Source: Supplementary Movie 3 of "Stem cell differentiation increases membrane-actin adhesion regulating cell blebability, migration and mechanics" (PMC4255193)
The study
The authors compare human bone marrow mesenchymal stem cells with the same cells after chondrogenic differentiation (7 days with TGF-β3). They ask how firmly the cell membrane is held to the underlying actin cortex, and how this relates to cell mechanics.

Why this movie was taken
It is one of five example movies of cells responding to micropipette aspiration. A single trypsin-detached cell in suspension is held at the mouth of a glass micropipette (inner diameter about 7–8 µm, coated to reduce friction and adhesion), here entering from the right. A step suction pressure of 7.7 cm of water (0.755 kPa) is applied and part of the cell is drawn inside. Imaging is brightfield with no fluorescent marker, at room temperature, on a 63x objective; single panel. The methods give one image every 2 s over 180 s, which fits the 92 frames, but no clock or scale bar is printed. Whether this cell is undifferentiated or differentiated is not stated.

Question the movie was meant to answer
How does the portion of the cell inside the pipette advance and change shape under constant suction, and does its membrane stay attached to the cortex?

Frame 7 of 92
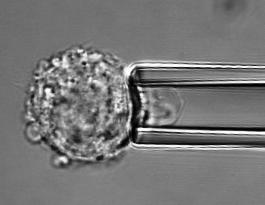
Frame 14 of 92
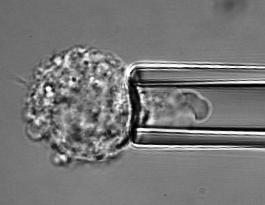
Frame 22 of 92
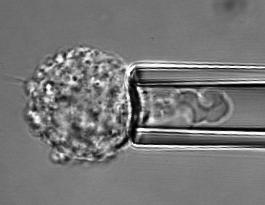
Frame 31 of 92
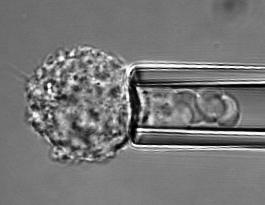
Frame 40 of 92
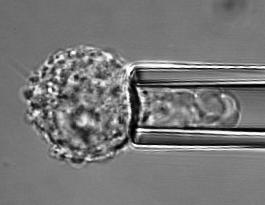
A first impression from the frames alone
A round lobe swells through the area of an already inflated clear bleb and keeps its own outline. Seen: by frame 22 a curved contour bulges from the notch, by frame 24 it overlies the clear compartment, and by frame 27 it reaches the tip. Its rounded outline stays recognisable for long afterwards, and the old front contour vanishes as it passes. Known: a bleb is bounded by plasma membrane, so cytosol breaking into an existing bleb should mix rather than keep a sharp edge. Inference: the lobe is a second bleb overlapping at another depth, or a herniation through the old scar carrying a coherent cortex or gel boundary into the first bleb. The second option would be a bleb within a bleb, which successive detachment at the tip does not explain.

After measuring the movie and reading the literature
New bleb overlaps old bleb, not inside it
In one stem cell being sucked into a glass tube, a fresh membrane bubble appears to grow over or under an older bubble rather than inside it, because most of the older bubble's front edge stays in place as the new one passes it.

First, what is untested: no optical sections or membrane and actin labels exist for this brightfield movie, so depth and mechanism are inferred. The claim concerns one event in one cell, with one similar event in another movie.

Under steady suction the cell throws out clear blebs one after another. The first reader saw a rounded lobe swell through an inflated bleb and asked whether it was a bleb within a bleb. The lobe is real. It appears at the upper notch between frames 21 and 22 and sweeps across the clear bleb, its leading edge moving about 7 px per frame on row 110 until frame 26, without pausing at the old front. Pipette position, focus and frame differences give no sign of an artefact.

The statement that the old front vanishes holds only in part. In 8 of 11 directions the old front keeps at least 75% of its frame-21 contrast at frame 34. In 3 of 11, all lower right, it falls to between 36% and 66%, and at 30 degrees its dark inner band is lost. The lasting ring is therefore a composite, mostly the old front on its right and the rear edge of the new lobe on its left.

A control shows the measure can detect loss. When a bleb grew from the tip at frames 15-18, the old contour fell below 42% in 8 of 9 directions. Against this, most of the tested front behaves as though still bounded by medium at some depth. Reversed edge contrast in the upper sectors also suggests a different depth, but the lower part has the same polarity as the old front.

I conclude, at about 75%, that a second bleb overlaps the first along the viewing axis, probably joined to or stripping it at lower right. A membrane peel spreading over the old cortex, about 20%, fits the lower right better and may be mixed in. Herniation inside an intact bleb is unlikely.

Movie 5 shows one similar crossing, starting as an isolated blurred spot, but persistence of its old front is clear in only 1 of 7 row bands. Movie 4 has side-by-side lobes; Movies 1 and 2 show none in sampled frames.

The authors already report that some multi-blebbing was three-dimensional and label this movie multi directional. The figures opened do not show this crossing. Related papers describe successive blebs with new cortices and blebs at concave sites in Dictyostelium. The result is ordinary, and useful mainly as a caution about overlapping contours.

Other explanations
1) Spreading peel: old-bleb membrane detaches from its newly formed cortex from notch to tip, leaving that cortex as the inner ring. FOR: contrast collapse at lower right (3 of 11 directions), the same edge polarity there, and the inner contour retracting faster than the outer. AGAINST: 8 of 11 directions do not collapse, unlike the 1 tip-bleb control. About 20% as the main account; a mixture with overlap is likely at lower right.
2) Herniation through the old scar inside an intact first bleb. AGAINST: the edge passes beyond the old front without pause and most of that front stays put. About 4%.
3) Drift, focus or splice artefact: about 1%, given checks.

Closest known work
Nearest: PMC4255193 (opened), the source: multi-directional and three-dimensional blebbing in this same movie. What is left as new is only the detail that one lobe crosses another while most of the old front persists.
PMC4769141 (opened, passages): same group and assay; about 94% of bleb-forming hMSCs make successive blebs, each with a new cortex; no overlap in depth in the passages read.
PMC5532237 (opened, passages): Dictyostelium blebs prefer concave regions and leave an F-actin scar; similar to the notch origin here, different system.
PMC9037949 (opened, passages): Dictyostelium bleb initiation sites on the actin scar.
PMC5709380 (search only): 3D model of blebbing with adhesion rupture.
Searches in checks gave nothing closer in titles and openings.

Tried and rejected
Drift, focus and splice as causes: rejected. Ring as wholly the new lobe: rejected for 8 of 11 directions. My earlier claim that contrast does not fall anywhere: withdrawn, it falls in 3 of 11 directions; the five sectors in a check stopped at 35 degrees. Edge polarity as a sole depth test: not sufficient, since it varies along the new contour. The frame 11-14 event in Movie 3 was uninformative (old-front contrast weak beforehand). The Movie 5 tip-bleb at frames 32-45 was not a clean second control: contrast drops but a pale band remains.

